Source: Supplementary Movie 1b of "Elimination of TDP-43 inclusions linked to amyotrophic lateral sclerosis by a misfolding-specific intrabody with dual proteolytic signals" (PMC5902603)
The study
The authors made a single-chain antibody fragment (3B12A scFv) from an antibody that recognises misfolded or mislocalised TDP-43, a protein linked to ALS. They express it inside cells, here with an added chaperone-mediated autophagy signal (scFv-CMA), and test what it does to mutant TDP-43.

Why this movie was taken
It is one of a pair (1a, 1b) of live HEK293A cells expressing GFP-tagged TDP-43 with a defective nuclear localising signal plus C173S/C175S, an aggregation-prone cytoplasmic mutant, with or without scFv-CMA. The caption does not say which is which; from the order, 1b is probably the culture with scFv-CMA, but this is unsure. Green is GFP-TDP-43; blue is Hoechst 33342 (nuclei), which the authors use to follow cell number. Single panel, widefield fluorescence microscope, one frame every 30 min for 48 h, starting about 24 h after transfection according to the methods; clock in h:min. No scale bar.

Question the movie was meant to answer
How do the GFP-TDP-43 signal (number, size and brightness of spots) and the number of stained nuclei behave over 48 h in this culture?

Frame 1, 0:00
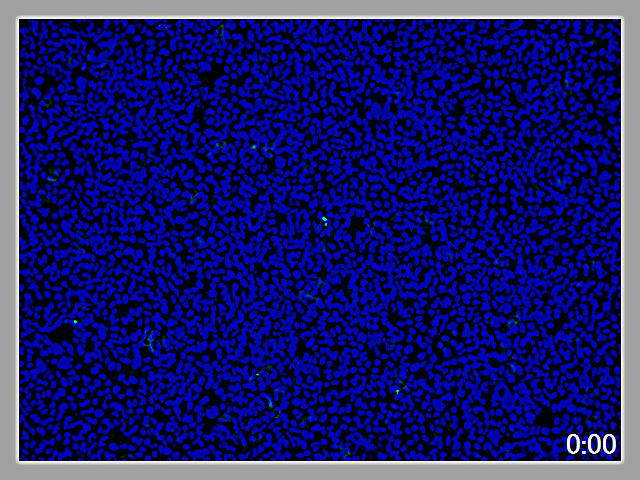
TDP-43 is an RNA-binding protein that normally shuttles but sits mostly in the nucleus, where it regulates splicing. These HEK293A cells were given a GFP-tagged version that cannot be imported efficiently because its nuclear localising signal is defective, and whose C173S/C175S changes destabilise the RRM1 fold, so it builds up in the cytoplasm and tends to misfold and aggregate. In other work, cells handle such protein by chaperone refolding, proteasomal degradation and autophagy. The scFv-CMA, if present in this culture, should bind misfolded TDP-43 and offer it to Hsc70 and LAMP2A for uptake into lysosomes. The experiment asks whether aggregates then build up or stay scarce, and whether cell number holds.

About a day after transfection, the culture is a crowded, nearly confluent sheet, with Hoechst-stained nuclei packed closely and only small gaps between them. Only a small minority of cells show detectable GFP-TDP-43. Most of these carry it as faint rims and streaks beside or around nuclei, as expected for a diffuse, cytoplasmic protein. Only a handful hold compact, bright spots, including a close cluster near the middle of the culture; these are probably early inclusions, though a rounded, strongly expressing cell could look similar at this magnification. Aggregate load therefore starts low.

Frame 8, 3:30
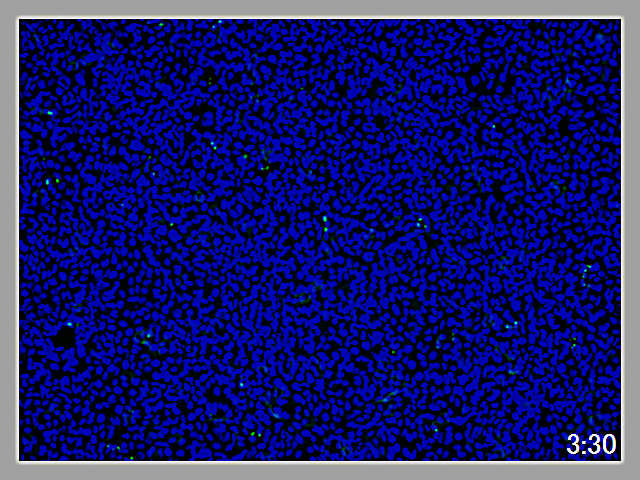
Cytoplasmic TDP-43 is condensing into puncta in more cells, so aggregate load has risen from a handful of bright spots to a few dozen, still in a small minority of the culture. The clearest case lies just beside the central cluster: a cell with only faint, diffuse GFP-TDP-43 at 2:30 holds several separate puncta at 3:00 and keeps them at 3:30. Such a switch within one 30-min interval probably means that existing soluble protein crossed a threshold and nucleated at several sites, rather than being newly made. Synthesis is probably also continuing, since other cells brighten while staying diffuse.

The central pair persists and looks slightly larger, as expected of stable inclusions. One early spot, however, gave way by 2:00 to a diffuse, branched signal, suggesting a rounded cell that re-spread, or a reversible assembly. Nuclei remain densely packed, with no obvious loss. If scFv-CMA is present, it is not preventing inclusions from starting.

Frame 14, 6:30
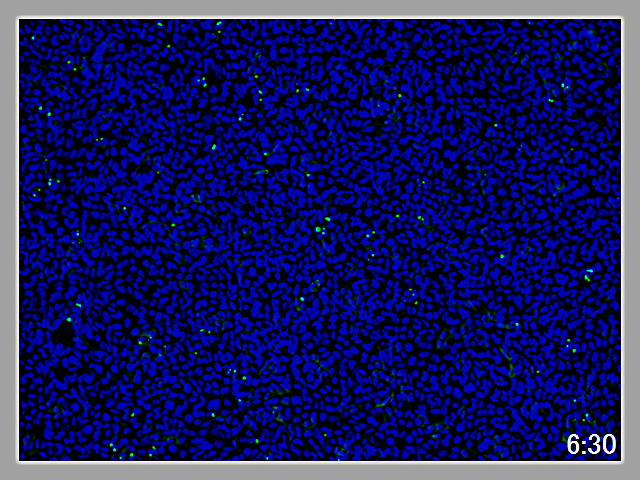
Aggregation is spreading to more of the expressing cells, while inclusions within some cells consolidate. Puncta have roughly doubled since 3:30. Toward the right edge, one cell with diffuse GFP-TDP-43 shows a weak spot at 4:00 and a compact bright one by 4:30 that lasts to 6:30, while its diffuse signal fades. This supports recruitment of existing soluble protein into an inclusion.

Close by, a string of five or six small puncta becomes two or three larger bodies, mostly between 4:00 and 5:00. This is probably coalescence, by fusion of still-fluid condensates or by dynein-driven gathering, as in aggresome formation in other work; tight clustering below the resolution could look the same. Not every assembly is lasting: one neighbouring group of puncta fades back to a faint haze by 6:30, through dissolution, clearance or a focus change.

Nuclei look smaller across the whole culture only at 6:30, probably an imaging effect, so cell loss is not evident. Formation still outpaces any clearance.

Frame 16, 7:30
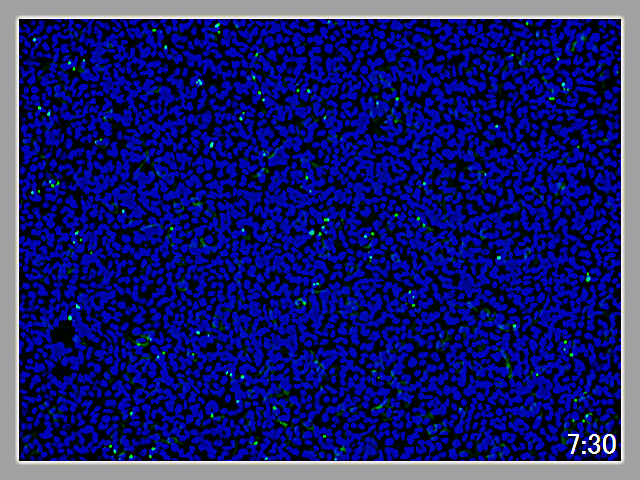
GFP-TDP-43 inclusions are still increasing while those already formed are kept and consolidated. Bright spots rise by roughly a third between 6:00 and 7:30, although the 6:30 frame itself is dim. Most of the extra spots lie on or beside cells that already showed GFP-TDP-43, so inclusions are probably maturing in expressing cells more than starting in new ones. The right-edge cluster of two or three bodies comes together into essentially one compact body by 7:30, and a small group in the upper left tightens into one bright spot in the same hour. This adds support for coalescence, though overlap along the line of sight could mimic it. In the central cluster, by contrast, the largest body moves away from its neighbours without breaking up, so these probably lie in different cells.

Below that cluster, a compact spot opens into a curved perinuclear rim with a bright spot on one side. This probably is a rounded cell re-spreading; partial release of TDP-43 from an inclusion is less likely.

Faint cytoplasmic GFP-TDP-43 shows in more cells at 7:30, perhaps from continuing synthesis, but nuclei also look larger then, so focus or exposure may contribute. Their return to larger size supports no real shrinkage at 6:30, and the sheet shows no evident cell loss.

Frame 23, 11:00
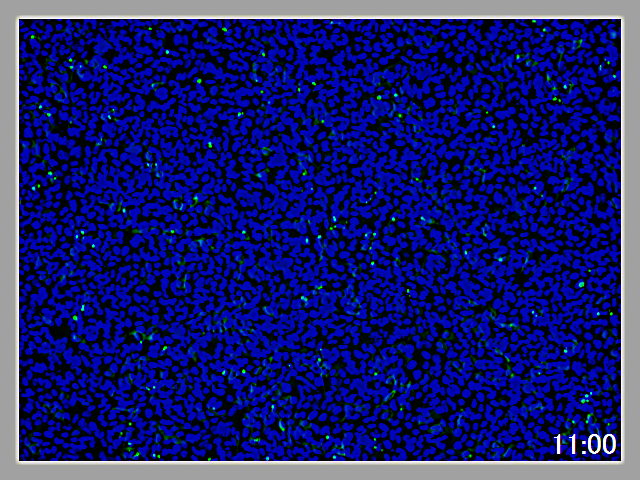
Cytoplasmic GFP-TDP-43 is spreading to many more cells, and inclusions keep rising with it. The area of faint perinuclear signal roughly doubles between 7:30-8:00 and 11:00 and spot number rises by about a third or more, so synthesis is probably still filling the soluble pool faster than it is cleared. Much of the increase is in weaker spots; the brightest class grows less. New puncta appear near the top right corner between about 8:30 and 10:00 and last to 11:00, so they are not flicker. Below the central cluster, the perinuclear rim seen at 7:30 gives way to a compact bright body by about 9:00, which fits recruitment of soluble protein into an inclusion, or rounding of the cell.

Mergers and separations continue. Below and right of the centre, a group of about four bodies comes together into two by 9:30, and only a compact body with a small satellite remains at 11:00. The largest central body separates into two by 10:00, so it was probably two inclusions lying close together, perhaps in neighbouring or dividing cells. The right-edge merger was also incomplete or only overlap: a small body separates again by 8:30, while the large one stays compact, rounds up and is nearly as large as a small nucleus, so it could be a whole rounded cell.

The cell-free gap at lower left narrows, suggesting migration or growth into it. The Hoechst-stained nuclei remain dense, with no clear cell loss.

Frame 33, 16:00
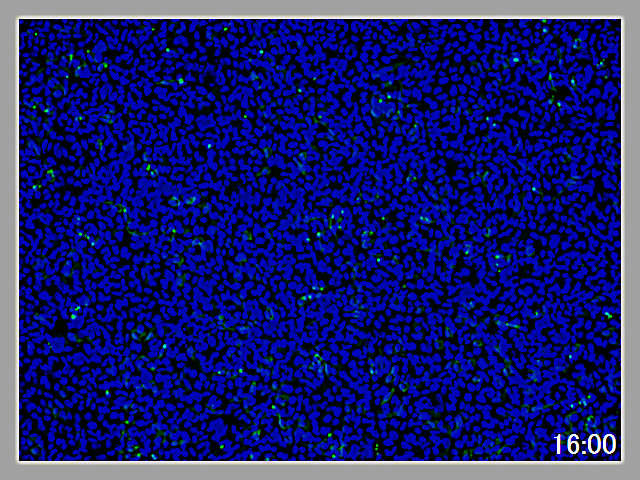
Loss of GFP-TDP-43 inclusions now roughly balances formation: spot number levels off, while the summed area of the brightest spots dips slightly. The clearest loss is the large, rounded body near the right edge. It is bright until about 11:30, shrinks and lengthens by 13:00, is in two fragments at 13:30 and is almost gone by 14:00, with its fluorescence lost rather than spread nearby. Such fast fragmentation of a long-lived, nearly nucleus-sized body, soon after it rounded up, probably reflects death and break-up of the host cell; disaggregation or lysosomal clearance is possible, but the frames cannot separate them.

Elsewhere inclusions divide rather than vanish. Below the central cluster, two bright bodies each separate into two by about 13:30, giving a short row of four that lasts to 16:00. Fission, growth of a neighbouring inclusion, or division of the host cells could do this. Many expressing cells still show diffuse cytoplasmic rims around nuclei, and the area of this faint signal is no longer growing much, so supply to the soluble pool has probably come close to balance with loss.

Small gaps open in the upper right while others change shape, and the lower-left gap shrinks to about half by 15:00 without closing. The sheet is probably rearranging; Hoechst-stained nuclei remain dense, with no broad cell loss. Spot turnover alone does not show that scFv-CMA is acting.

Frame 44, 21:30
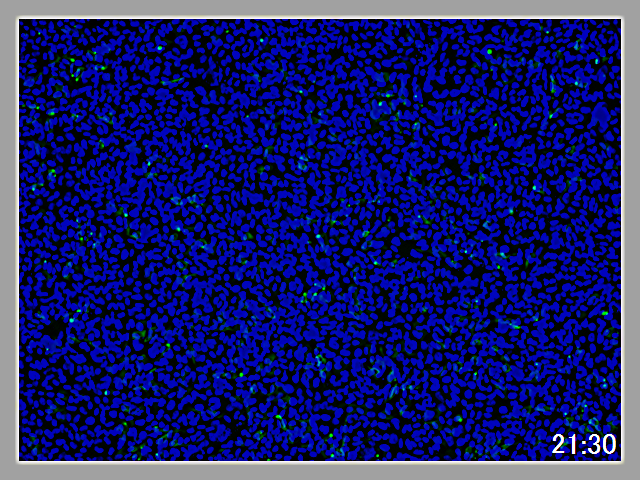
GFP-TDP-43 inclusions are in a steady state: spot number stays level from 16:00 to 21:30, and the faint cytoplasmic signal around nuclei also holds. Supply, condensation and loss are therefore close to balance in the population, with no net clearance. Beside the upper-right gap, a small group of puncta gathers and stretches into one spot with fine, streaky processes by 21:30. Its total GFP-TDP-43 signal changes little over these hours, so the host cell is probably changing shape and carrying its inclusions along, rather than clearing them. This is a caution for reading spot loss as degradation.

Other inclusions are durable: one near the top right stays compact while moving steadily for over five hours, probably carried by a migrating cell. Nucleation also continues, since a faint signal right of centre becomes a compact spot by about 19:30 and lasts to 21:30; a process of the cell rounding up into focus could look similar.

The sheet of Hoechst-stained nuclei holds, with no measurable fall in nuclear number. A small gap opens right of centre from about 19:30, while the lower-left gap widens again, so cells are still rearranging. If scFv-CMA is present, it is compatible with this plateau, but so are falling transient expression and ordinary proteolysis.

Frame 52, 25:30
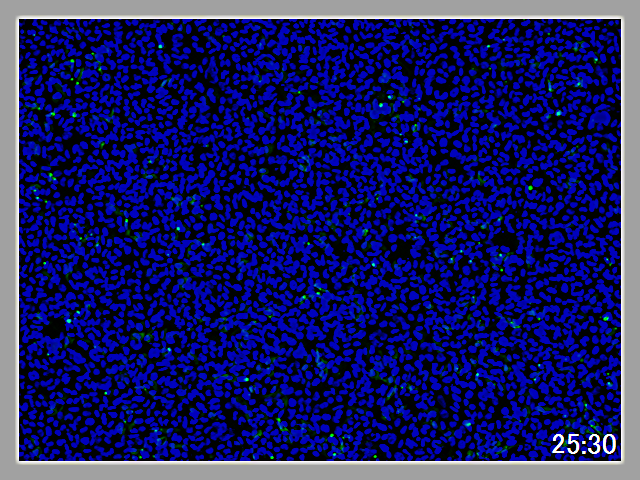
Compact TDP-43 inclusions persist while the faint perinuclear GFP-TDP-43 begins to weaken. The faint signal is lower by 25:30, consistent with recruitment into inclusions, degradation or declining transient expression. Much of the drop comes in the last 30 min, however, as nuclei also look smaller and even bright spots are fewer, so focus or exposure probably exaggerates it.

Host-cell shape is remodelling inclusions. In the upper right, the stretched, streaky cell beside the gap shortens again and its signal becomes a compact bright spot by 25:00-25:30, without an obvious gain in total GFP-TDP-43. Right of centre, a spot with a faint tail loses the tail at 23:30-24:00 and is a rounded, compact body by 24:30, then shifts by about a cell width by 25:30. The cell has probably retracted its process and rounded up, as happened before the earlier break-up near the right edge; tightening of an inclusion alone would not explain the lost tail. Near the top right, another bright body opens into a streaky perinuclear signal, so turnover remains mixed.

A new cell-free hole opens right of centre around 24:00 and enlarges by 25:30, probably by retraction or detachment of a few cells. Hoechst-stained nuclei remain dense elsewhere, and no selective loss of inclusion-bearing cells is evident.

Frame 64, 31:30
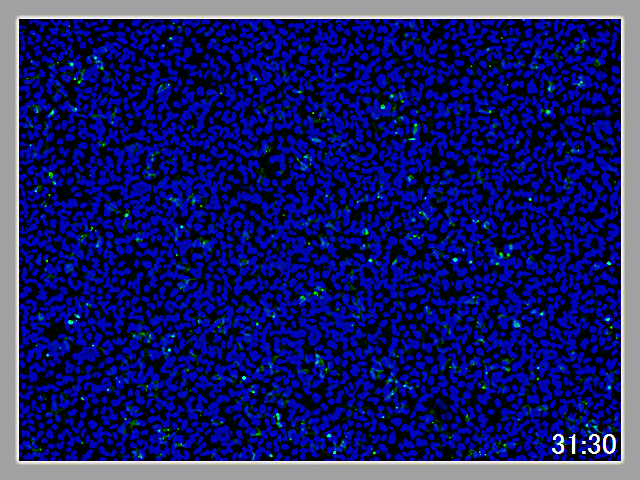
Inclusion formation again exceeds loss: GFP-TDP-43 spots rise by roughly a quarter from the level around 25:00, many of the added ones small. The soluble pool is not exhausted, as faint perinuclear signal is stronger again from 26:30 and widespread at 31:30, so much of the drop at 25:30 was probably focus or exposure. It stays somewhat below its level at 20:00, though, so soluble protein may be passing into inclusions or being replaced more slowly.

Cells close the hole right of centre by about 27:00, and an expressing cell takes part: a cell carrying bright GFP-TDP-43 lies within the hole at 26:30, probably having crossed from its upper rim, and then sits against the cells on the lower rim. The cluster there becomes a brighter group of several bodies that lasts to 31:30, so arrival of another expressing cell explains at least part of its growth. Carrying TDP-43 inclusions evidently does not stop a cell from migrating. Near the centre, a compact, rounded body stays. In contrast, the body that had rounded up by 24:30 shrinks from about 27:30 to a small spot, which could mean host-cell death, clearance or a focus change.

Another gap opens left of centre from about 28:30 and does not close. Hoechst-stained nuclei remain dense, so the sheet is still repairing some local gaps, without evident broad cell loss.

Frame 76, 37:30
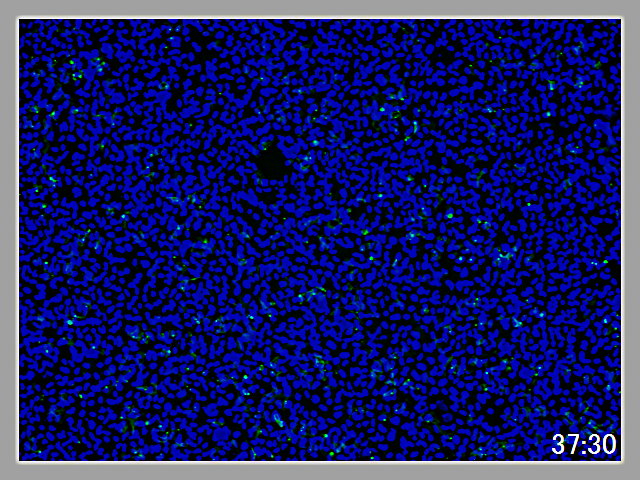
GFP-TDP-43 inclusions are increasing again, mostly as small spots, while the cell sheet fails to repair one of its gaps. Spot number rises by about a fifth and the brightest class by more, while faint cytoplasmic signal dips and recovers without growing. Condensation of the existing pool, together with continuing synthesis, would fit. Right of centre, two small puncta present by 33:00 become one by 34:00 and a bright, compact body at 37:30, so inclusions probably still merge and grow. The rounded body near the centre also persists. In contrast, the long-lived central row becomes streaky processes studded with small spots, and the cluster beside the earlier right-of-centre hole also looks less compact. Re-spreading of the host cells would fit best, since bright signal remains; partial dissolution is possible.

The hole left of centre triples in area. At 35:30 a bridge of a few nuclei still spans it, including one faintly GFP-TDP-43-positive cell; by 36:00 the bridge has snapped back into the rim. The cells there are visibly retracted, not lost, so tension in a weakly attached sheet probably widens the hole. Gaps between Hoechst-stained nuclei roughly double in total area, while nuclear number falls only slightly. Expressing cells, some with small inclusions, line part of the rim, but most of its cells are GFP-negative, so inclusion toxicity is not the obvious cause.

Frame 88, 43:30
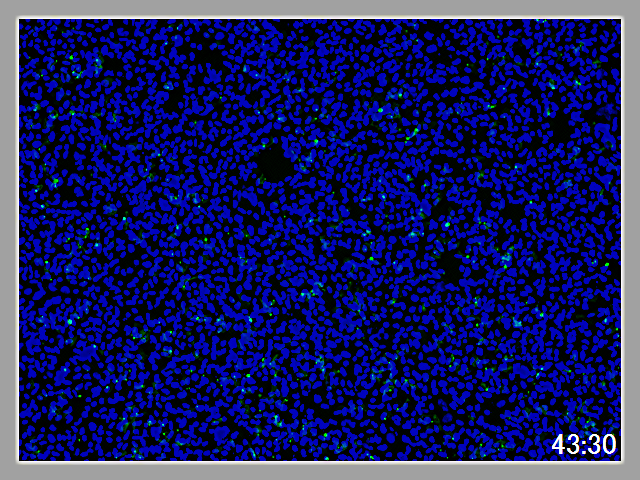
The sheet is now losing its hold in several places, while GFP-TDP-43 inclusions stay at their raised level or increase slightly. In the right half, one gap between Hoechst-stained nuclei, close to the site of the earlier right-of-centre hole, enlarges around 39:30-40:30. A second, several cell widths nearer the centre, and a third in the upper right then widen through 43:30. None closes, and the hole left of centre also stays open. Total gap area about doubles over these six hours, whereas the number of nuclei falls by only a few per cent, so cells are mainly pulling together rather than disappearing. Overcrowded HEK cells adhere weakly, so local retraction with some detachment is likely; death, phototoxicity or Hoechst stress could contribute.

Several inclusions sit beside the expanding second hole and persist at its rim, so their host cells are not obviously the first to leave. The compact body right of centre also endures, as does a bright spot in the upper left. In the upper middle, an elongated, bright assembly swings its axis with small puncta beside it, probably following its host cell. There is no wholesale clearance that would demonstrate scFv-CMA action.

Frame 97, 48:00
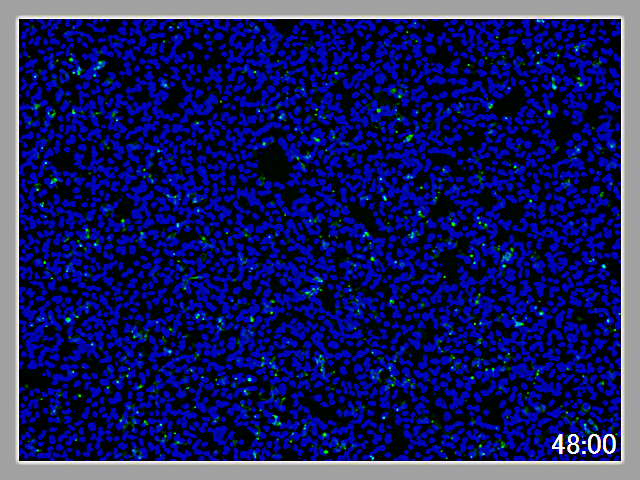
The monolayer keeps loosening while GFP-TDP-43 inclusions rise further, so aggregation and sheet failure now progress together, without showing that one causes the other. Spots increase by more than a tenth in these last hours and the brightest class by about a quarter, mostly as small puncta, while faint cytoplasmic signal does not grow. TDP-43 is therefore probably still condensing from the soluble pool. Beside the upper-right gap, for example, a weak, irregular signal becomes a compact bright spot by about 45:00 and lasts. The right-of-centre compact body also persists, and the elongated assembly nearby shortens, perhaps as its host retracts.

Gaps between Hoechst-stained nuclei multiply: one widens just right of the centre by about 46:00, others appear toward the lower left late on, and another opens in the upper right by 48:00. The large hole left of centre stays open, and the right-of-centre hole stops widening after about 45:00. Nuclear number has fallen by roughly a tenth since the start, while gap area has risen much more, so retraction with modest cell loss is likely; smaller-looking nuclei may partly reflect focus or exposure.

Bright, compact spots are now about twice as many as during the plateau around 21:30. If scFv-CMA is present, it does not abolish inclusions or stop them from increasing; a slowing effect can be judged only against movie 1a.

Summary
Defective nuclear import leaves GFP-TDP-43 in the cytoplasm, where the C173S/C175S changes favour misfolding. Soluble protein condenses into inclusions, while synthesis probably replenishes it and degradation or host-cell loss removes some assemblies. At 0:00 a few expressing cells hold compact spots in a nearly confluent sheet. From 0:00 to about 11:00 faint cytoplasmic signal and inclusions both rise steeply; some cells switch from diffuse signal to puncta within 30-60 min, and some puncta appear to merge. From about 11:00 to 25:00 both hold level, although individual assemblies split, merge or are lost; one large, rounded body breaks up at 13:00-14:00. After about 25:00 inclusions rise again, mostly as small bright spots, while faint signal slowly falls by about a quarter. The sheet closes a hole by about 27:00, with an expressing cell moving into it, but another, left of centre, keeps widening, visibly by retraction at 35:30-36:00, and gaps multiply after about 38:00.

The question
GFP-TDP-43 spots rise about 17-fold by 11:00 (from 13 to roughly 220), stay level to about 25:00 and reach about 390 at the end; the brightest class doubles between 21:30 and 48:00. Late spots are mostly small, and large inclusions do not become clearly commoner. Nuclear number falls by about 12% (roughly 3,300 to 2,900, touching nuclei limiting accuracy), mostly after 30:00, while cell-free gaps grow from under 1% to about 7% of the field, so retraction exceeds cell loss. Focus or exposure varies between frames, but not with a trend that explains the late rise. In movie 1a, counted the same way, bright spots reach about three times as many, nuclei fall by about 27% and gaps spread far more widely. This agrees with 1b being the scFv-CMA culture, but 1a starts with fewer cells and about four times the area of faint GFP-TDP-43. Relative to expressing area, its excess of bright spots at 48:00 is only about 1.4-fold, so lower expression in 1b could account for much of the difference.

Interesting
1. Inclusions rise in two phases. The first follows spreading expression; the second comes while the soluble signal declines, so existing protein may be condensing into many small bodies as transient expression fades or proteostasis fails. The two phases are clear; the cause is a guess. Track GFP per cell until onset, and block synthesis with cycloheximide before each phase. Because chaperone-mediated autophagy takes up only soluble protein (PMC7040037), scFv-CMA would be expected to act on the supply to inclusions rather than on established ones; induce it before or after inclusions form.

2. Spot loss is not always clearance. The body that broke up at 13:00-14:00 lost most of its fluorescence, probably with its host cell, whereas a group that seemed to fade by 21:30 kept its total signal and became compact again by 25:30 as its cell changed shape. Confidence is moderate, with few examples. Add a cell marker and viability dye, measure total GFP per cell, and inhibit lysosomes or knock down LAMP2A.

3. Holes widen with modest loss of nuclei, and inclusion-bearing cells persist at their rims and can migrate. Crowding, tension, weak adhesion or light and Hoechst stress may drive this more than aggregates, yet the far larger gaps in movie 1a allow a role for TDP-43 toxicity. Confidence is moderate for retraction, low for its cause. Compare untransfected, unstained and sparsely illuminated cultures seeded equally, with death markers and tracked nuclei.

